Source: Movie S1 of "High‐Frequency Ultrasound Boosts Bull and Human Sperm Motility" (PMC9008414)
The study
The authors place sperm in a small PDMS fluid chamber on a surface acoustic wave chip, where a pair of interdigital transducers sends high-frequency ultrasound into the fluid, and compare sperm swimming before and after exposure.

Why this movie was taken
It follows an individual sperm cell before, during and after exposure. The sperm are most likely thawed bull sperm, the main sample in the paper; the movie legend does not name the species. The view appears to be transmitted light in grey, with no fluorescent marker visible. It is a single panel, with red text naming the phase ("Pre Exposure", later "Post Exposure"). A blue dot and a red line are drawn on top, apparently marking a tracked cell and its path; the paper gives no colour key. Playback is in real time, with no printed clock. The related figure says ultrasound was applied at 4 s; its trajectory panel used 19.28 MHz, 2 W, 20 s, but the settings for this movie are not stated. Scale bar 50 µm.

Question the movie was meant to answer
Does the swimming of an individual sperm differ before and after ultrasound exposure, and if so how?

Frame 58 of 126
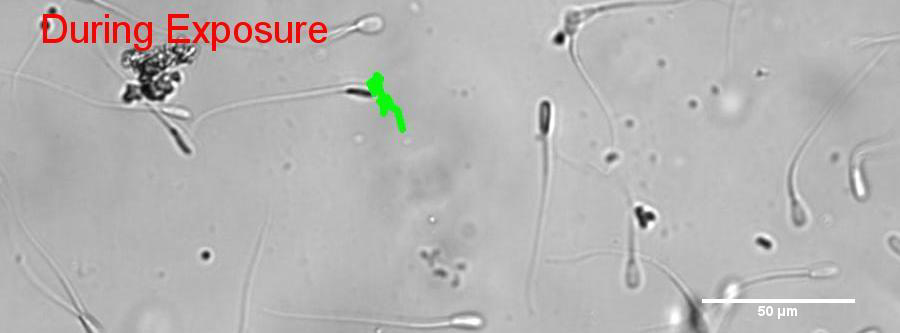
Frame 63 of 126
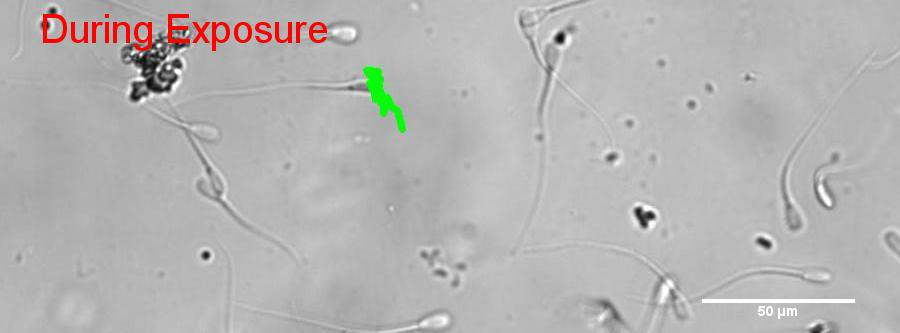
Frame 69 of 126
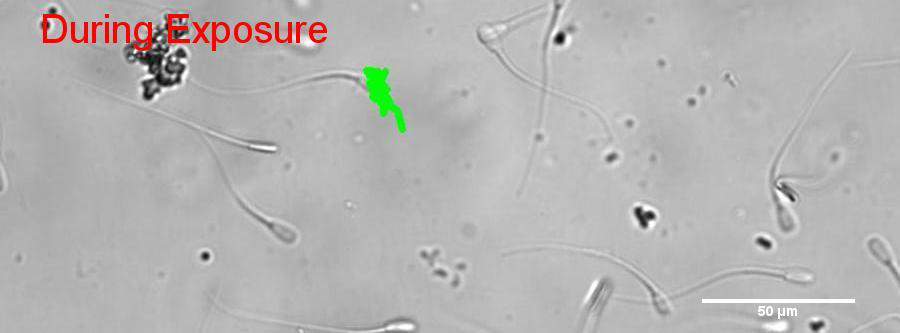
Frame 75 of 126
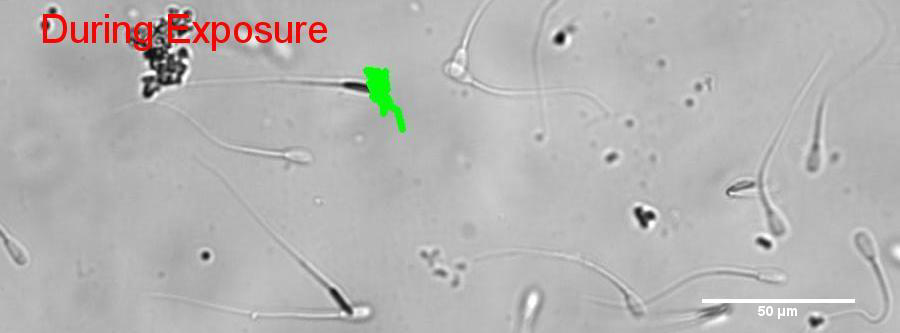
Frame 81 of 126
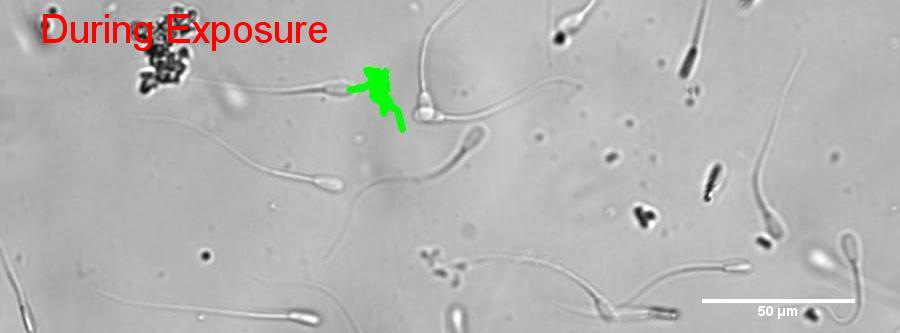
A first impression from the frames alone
The straight-tail pause may be partly a view along the beat plane: tail straightness goes with an edge-on head. Seen: during exposure the tail looks nearly straight in most sampled frames with an edge-on head (61, 68, 75, 76) and curved in frames with a face-on or tilted head (63, 65, 69, 72). After switch-off the head turns edge-on (clear in 93 and 97) and the tail looks straight until about frame 100, when a deep bend appears with the head no longer edge-on. Established: sperm flagella beat in a roughly planar or flattened-helical way, with the beat plane linked to the flat head, so a cell locked edge-on can hide its bends. Inference: the 15-frame pause may be a halt in rolling with the beat turned out of the image plane, not a motor stop. Against this, the tail stays fairly sharp along its length and the head does not advance. If the motor really stopped, a straight tail suggests a relaxed or regulated stop, because abrupt ATP loss often freezes bends in place. The notes treated the stillness only as a motor pause.

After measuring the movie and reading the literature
Sperm's straight-tail pause is not just viewing angle
In one sperm the tail looks straighter when the flat head is seen edge-on, but its long still pause began with the head face-on and the tail already nearly straight, so viewing angle alone does not explain it and a real halt in beating is more likely.

The question was whether the tracked sperm's quiet spell around ultrasound switch-off is a real halt or an illusion from looking along the plane in which the tail bends. Everything here rests on one cell. Out-of-plane motion could not be measured, and the cause of the quiet spell could not be tested.

The geometric half of the idea holds. While the cell beats during exposure (frames 54-76), the tail departs from a straight line by a median 0.96 px in 7 edge-on frames and 2.13 px in 16 others (rho -0.63, nominal P). Three of the 16 are also straight. The link is expected: bull sperm near a surface can keep head and beat in one plane (PMC4667638), and 2D recordings of a mostly planar beat are projections (PMC4354980).

The pause is another matter. Kymographs across the tail show that irregular beating ends at about frames 74-77, some 8-10 frames before the "Post Exposure" label. In 11 of the 12 frames 77-88 the tail is nearly straight beside a face-on head (median 1.05 px; 0.61 px in 85-88), straighter than in the 16 beating frames. Only over about 88-92 does the head turn slowly edge-on, with no change in tail behaviour. This is the result the first reader named as refuting projection. The edge-on part alone, 92-99, would not decide it: its shape matches edge-on beating frames. What argues for a halt there is continuity with the earlier frames and nine edge-on frames in a row, against at most two during beating.

Two things count against a clean halt. Frame 84 carries one shallow bend (2.17 px), either recoil or a weak stroke. Tail contrast, which I had hoped would reveal hidden bending, overlaps between pause and beating and decides nothing.

The tail drifts slowly one way in late exposure and back after the label changes. Pushing by the SAW-induced flow marked in Fig. 1c would fit but is untested. The tail's far end lies at a debris clump from about frames 62-66 to 103. Contact alone does not prevent beating, since bends are seen at 64-73 and 100-102 with the end there.

I put a real halt at about 80%. Its cause stays open: clump, ultrasound, flow and spontaneous pausing are confounded. Movie S2's tracked cell shows no such pause (0 of 1). Fig. 1, the supplement text and the passages read do not mention it. The confirmed part is ordinary projection geometry; using it to explain the pause fails.

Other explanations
1. View along the beat plane for the whole pause: about 10%. For: 7 of 7 edge-on beating frames are fairly straight; the head is edge-on in 92-99. Against: 11 face-on frames were already straight and still, and stillness continued through the turn. As a partial contributor in 92-99 it cannot be excluded. For single beating frames (61, 68, 75, 76) it is the likely account (about 80%).
2. Aliasing (beat locked to the frame rate): about 3%. Against: near-constant shape for 15 frames while head angle changes, no head advance, neighbours change shape.
3. Tail held straight between clump and head with motors still active: about 6% as a full account. For: tail end lies at the clump, tail straight. Against: same end position with visible beating at 64-73 and a deep bend at 100-102. As a trigger of the stop: cannot tell.
4. Frozen or spliced frames: about 1%. Against: checks.

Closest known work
Nearest: PMC4354980 (opened, passages). Mouse sperm: episodic rolling, 2D images as projections of a predominantly planar beat, head optical signal for orientation, transient attachment and release. Same: the projection caution and attachment/release. Differs: mouse, beating continues while attached, no ultrasound, no straight pause in the passages read. What is left as new is only a single-cell halt with unknown cause.
PMC8387022 (opened, passages): bovine rolling in irregular bursts read from head intensity; head tethering stops rolling, not beating. No arrest.
PMC4667638 (opened, passages): bull sperm within 1 micron of a surface keep head and beat in one plane; rotating helical swimming elsewhere. Fits the head-tail link; no pause.
PMC6199306 (opened, passages): 3D bovine head spin and tail; non-spinning cells near surfaces. No pause.
PMC6023239, PMC8249298 (abstracts only): 3D beat and out-of-plane excursions.
Searches on arrest, pause, restart and acoustic exposure gave no matching account in titles and abstracts returned.

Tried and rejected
Two tail tracers jumped to passing sperm or the overlay and were discarded; the two-ended tracer of a check was checked on its overlays. Pixel change in a tail band was contaminated by passing cells. Ridge tracking hopped between bright and dark flanks, giving a spurious part of its 7 px drift; a check replaced it, though its traces at x=235 and x=265 also hop. Tail contrast as a focus test was dropped: pause and beating values overlap. Head angle in 102-126 was not scorable under the red track. Duplicate or missing frames rejected.

